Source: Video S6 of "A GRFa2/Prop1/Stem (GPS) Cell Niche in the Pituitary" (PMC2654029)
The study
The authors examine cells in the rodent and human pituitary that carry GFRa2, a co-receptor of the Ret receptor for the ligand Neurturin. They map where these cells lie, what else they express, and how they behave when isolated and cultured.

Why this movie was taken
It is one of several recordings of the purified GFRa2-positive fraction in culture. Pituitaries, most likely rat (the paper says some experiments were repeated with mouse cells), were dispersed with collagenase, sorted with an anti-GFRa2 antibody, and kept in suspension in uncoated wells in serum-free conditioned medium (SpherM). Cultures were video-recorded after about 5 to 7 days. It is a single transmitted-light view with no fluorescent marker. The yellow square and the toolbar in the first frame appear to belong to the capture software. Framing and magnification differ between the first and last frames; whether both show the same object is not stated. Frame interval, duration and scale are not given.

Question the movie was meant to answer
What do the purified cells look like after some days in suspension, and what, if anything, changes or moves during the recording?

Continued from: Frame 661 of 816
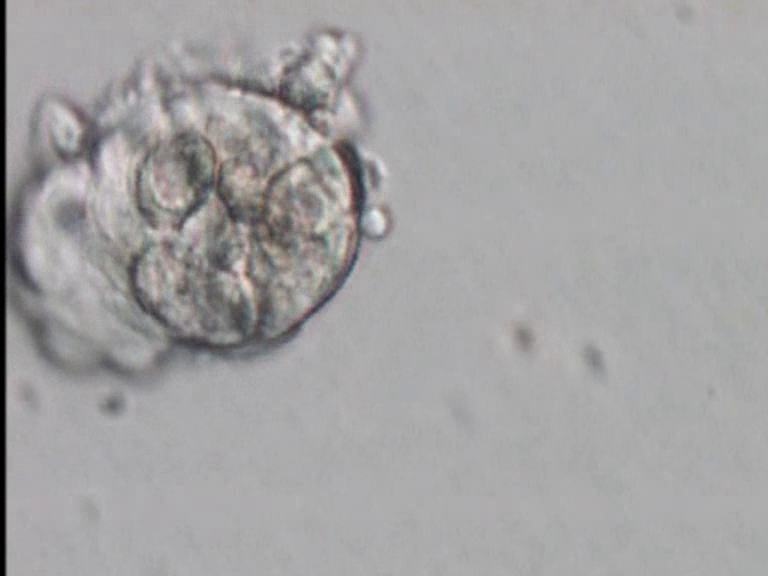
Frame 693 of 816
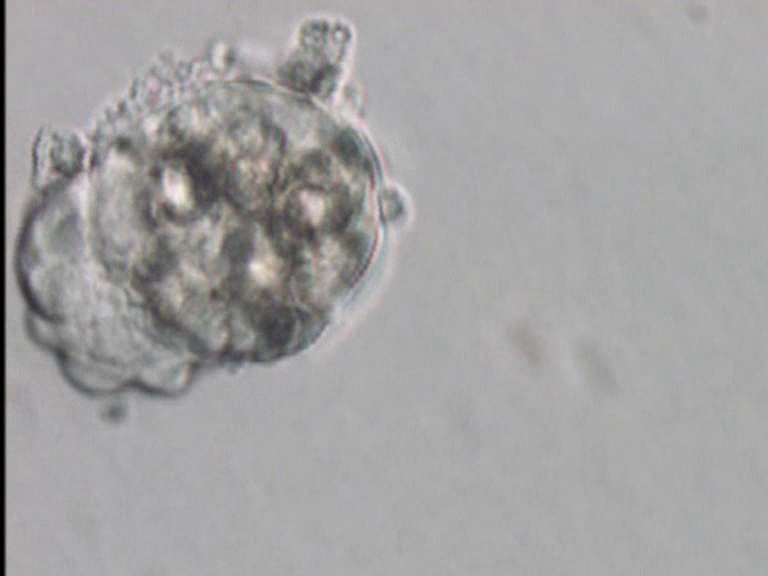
The cell body keeps turning slowly as one piece, roughly 7 degrees more in the same direction, in small and similar steps. The small rim cell moves one way and the junction cell on the opposite flank moves the other, while nearby particles show only slight zoom, so a weak surface torque, probably ciliary, still fits. No beat is resolved.

A focus shift now brings the pale lobe's edge into view as several rounded, bulging cells, strengthening the match with the earlier scalloped end. The spiky flank projections resolve into small beads, probably blebs or debris, so they no longer suggest cilia. The junction cell looks granular and lobed, perhaps a degenerating cell or cluster.

The compartments lose their thin outlines and regain bright centres while keeping their neighbours. Each rounded body is probably acting as a small lens, so brightness alone cannot identify a lumen; packed cells and vacuoles both remain possible.

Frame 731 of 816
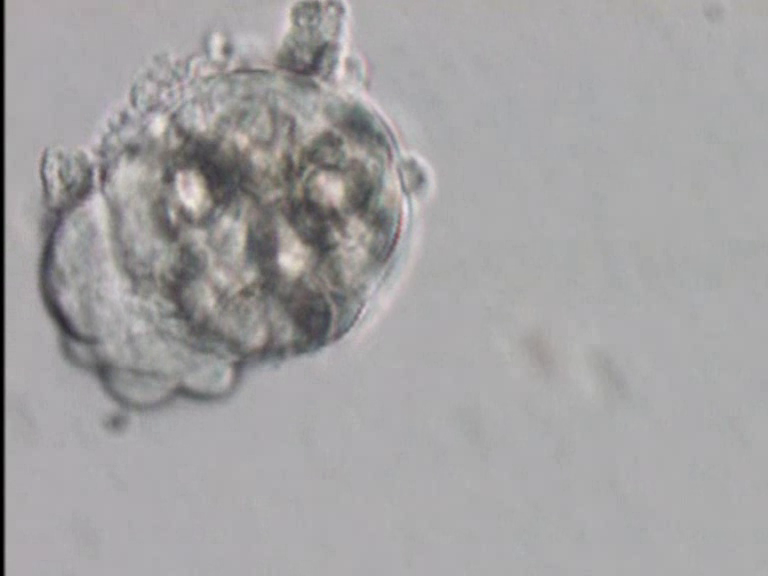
The cell body keeps turning as one piece in the same direction, by about 8 degrees, in small steps at much the same pace as before, so its drive has not run down. Discounting the shared zoom, the small rim cell and the remnants at the opposite lobe junction move in opposing directions, while the pale lobe's bulging cells sweep widest. The turning point lies off-centre, toward the beaded flank, which probably reflects uneven surface force or drag there.

The pale lobe slides past a small dark particle without visibly dragging it. The particle may be stuck or lie at another depth, but its stillness argues against a broad current. Ciliary propulsion remains the best guess, with no beat resolved.

The pale lobe's rounded marginal cells and its seam with the compartmented lobe become clearer, and the bright-centred compartments keep their neighbours. Adhesion therefore still carries the load across both lobes, with no visible cell exchange.

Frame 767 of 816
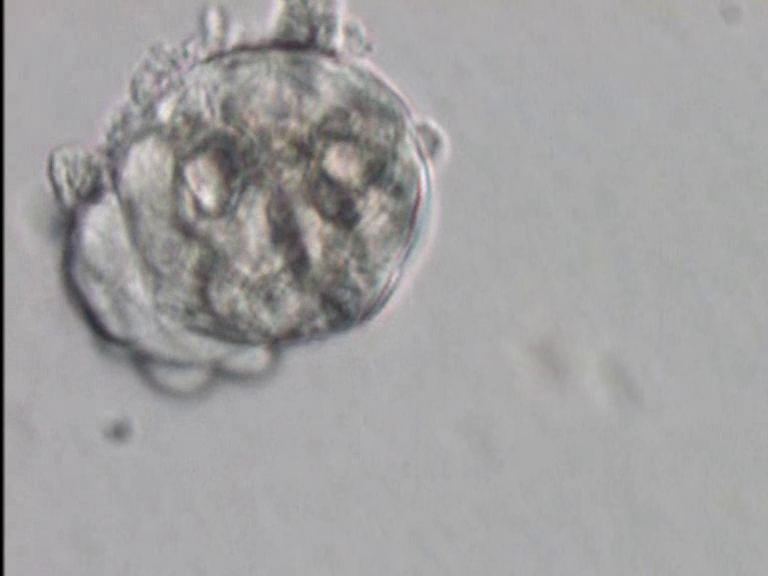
The cell body keeps turning as one piece in the same direction, by about 6 to 7 degrees, in small steps throughout. Discounting the shared zoom, the junction remnants barely move, while the rim cell on the far flank and the pale lobe's bulging cells swing through wide arcs. The effective pivot therefore now lies close to that junction, probably where drag or a light contact with the well balances the surface force. The small dark particle is not carried along although the pale lobe passes it. A ciliary torque still fits, with no beat resolved.

The bulging cells turn slightly more than the upper remnants, which suggests some tilt, with the pale lobe foreshortened, rather than cells sliding. A late focus change sharpens the seam and reveals a pale, elongated profile beside it, perhaps a cell. One compartment gains a crisp oval rim while a neighbour's bright centre narrows to a slit, so that brightness was partly optical. The compartments keep their arrangement, and adhesion holds.

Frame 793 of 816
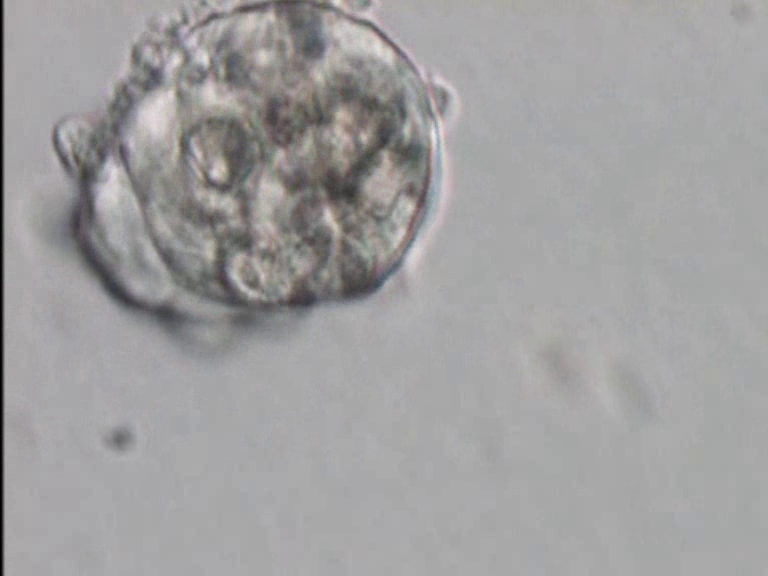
The cell body now mainly glides rather than turns, by about a tenth of its width away from the small dark particle, with about 3 degrees of further rotation in the same direction. Much of the advance comes in two abrupt shifts, one midway and a larger one near the end; the still moments between are repeated images, so they are not pauses in the drive. The junction remnants travel too, so the pivot I placed beside them was not a lasting contact. The particles show only slight zoom, so the surface force is probably now unbalanced enough to push as well as turn, unless missed time exaggerates the shifts. Cilia still fit, but no beat is resolved.

The pale lobe's bulging cells blur and protrude less while nearby particles keep similar sharpness, suggesting that the body also rolls or lifts. This brings other levels into view: a small oval profile near the margin, a granular round one between compartments, and a fuller ring around the largest compartment, with an off-centre bright spot inside. That could be a large cell or a vacuole with contents. The main compartments keep their order, so cohesion holds.

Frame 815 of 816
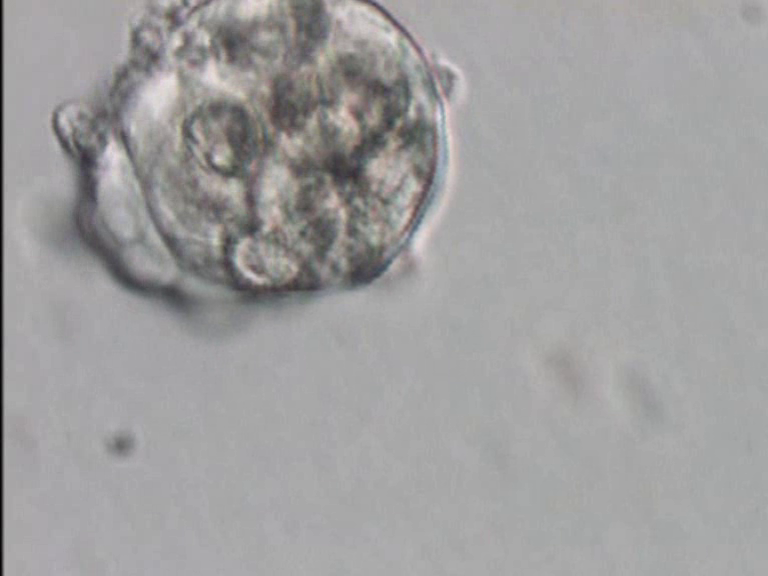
The cell body ends the recording a little further from the small dark particle, by about 4 to 5% of its width, with only about half a degree of further turning. Almost all of this comes in one short, abrupt shift late in the stretch; before it the recording repeats nearly the same image, so a rest cannot be told from missing time. The outlying cells on opposite flanks shift together while nearby particles show only zoom, so the surface force now mostly pushes, or drag resists turning more.

In the pale lobe, faint rounded outlines now fit side by side, which favours packed cells in a surface layer over one empty sac. The lower compartment changes from a bright-centred ring to a fuller, granular oval. Focus or tilt explains this, and cell or vacuole stays open.

Overall, the purified cells form a cohesive body that rotates and travels without visible growth or neighbour exchange. Ciliary propulsion is the best explanation: human pituitary cleft epithelium can bear cilia (PMC11920404), airway spheroids with outward motile cilia both rotate and travel (PMC12467051), and a companion recording in this study is described as a spheroid with cilia beating at one pole. Here no beat is resolved, and local flow is not excluded.

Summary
Cells sorted for GFRa2, kept without serum or an adhesive surface, form a cohesive two-lobed body. One lobe holds rounded compartments; the other is paler, with bulging marginal cells. Times are frame numbers because the interval is unknown.

The body turns from the start: about 6 degrees by frame 87, 3 to 4 more in one step by 89, and 8 to 9 more by 191. It swings about 32 degrees between 233 and 297, then roughly a quarter turn in each of the next two stretches, to 399 and 499, slowing through the second. Slow turning in the same direction follows to about 767, making about 280 degrees in all; short glides dominate to 815. Adhesion carries both lobes and the attached remnants together, without visible growth or neighbour exchange. Changing internal views probably reflect tilt and focus. Roughly two-fifths of the sampled images repeat the one before, so pauses and sudden steps are not reliable signs of changing drive.

Because nearby particles mostly stay put and the separate clump does not turn, force probably arises at the body's surface. Motile cilia are the best guess: a fine fringe stands off the paler lobe's far end (frames 141 to 249), but no beat is resolved. Local flow and traction on the well remain possible.

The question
Partly answered. After days in suspension, the purified cells appear as a compact, smooth-edged, two-lobed body with attached rounded cells or remnants (frames 1 and 191). The whole body moves: it turns slowly at first (1 to 191), reorients strongly by 499, keeps turning to about 767, and has glided further by 815. Compartments persist while the view of them changes (661 and 815). Continuity rests on the intervening frames, so this is probably one object, despite the zoom and its partial exit from view. The movie does not show cell identity, clonal growth versus aggregation, differentiation, or the motor, and without time or scale it gives no speed.

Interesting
1. Rotation keeps one direction, then gives way to short glides. Surface cilia may share a bias, with the balance of push and torque changing as drag or orientation changes; airway spheroids with outward cilia likewise combine rotation and travel (PMC12467051). Companion recordings fit: one is described as a spheroid with cilia beating at one pole, and in another a hollow spheroid travels while a solid neighbour barely moves, which argues against bulk flow there. Confidence: high for rotation, moderate for the glides, low to moderate for cilia. Test: high-speed imaging, acetylated tubulin staining, a dynein inhibitor, and tracer beads; an actomyosin inhibitor would test traction.

2. The lobes differ in organisation. They could be fused aggregates, different cell types, or healthy and degenerating regions. Compartments could be large cells, cell groups or vacuoles; in frame 661 they have granular interiors and one holds a smaller round profile. Confidence: high for the difference, low for its cause. Test: confocal imaging with membrane, nuclear, viability, GFRa2 and hormone markers, plus mixing of differently labelled cells.

3. Outlying rounded cells or remnants stay attached during rotation. They may be dying cells extruded but still held by adhesion, or late recruits. Confidence: moderate for attachment, low for origin. Test: caspase and E-cadherin imaging with continuous tracking.

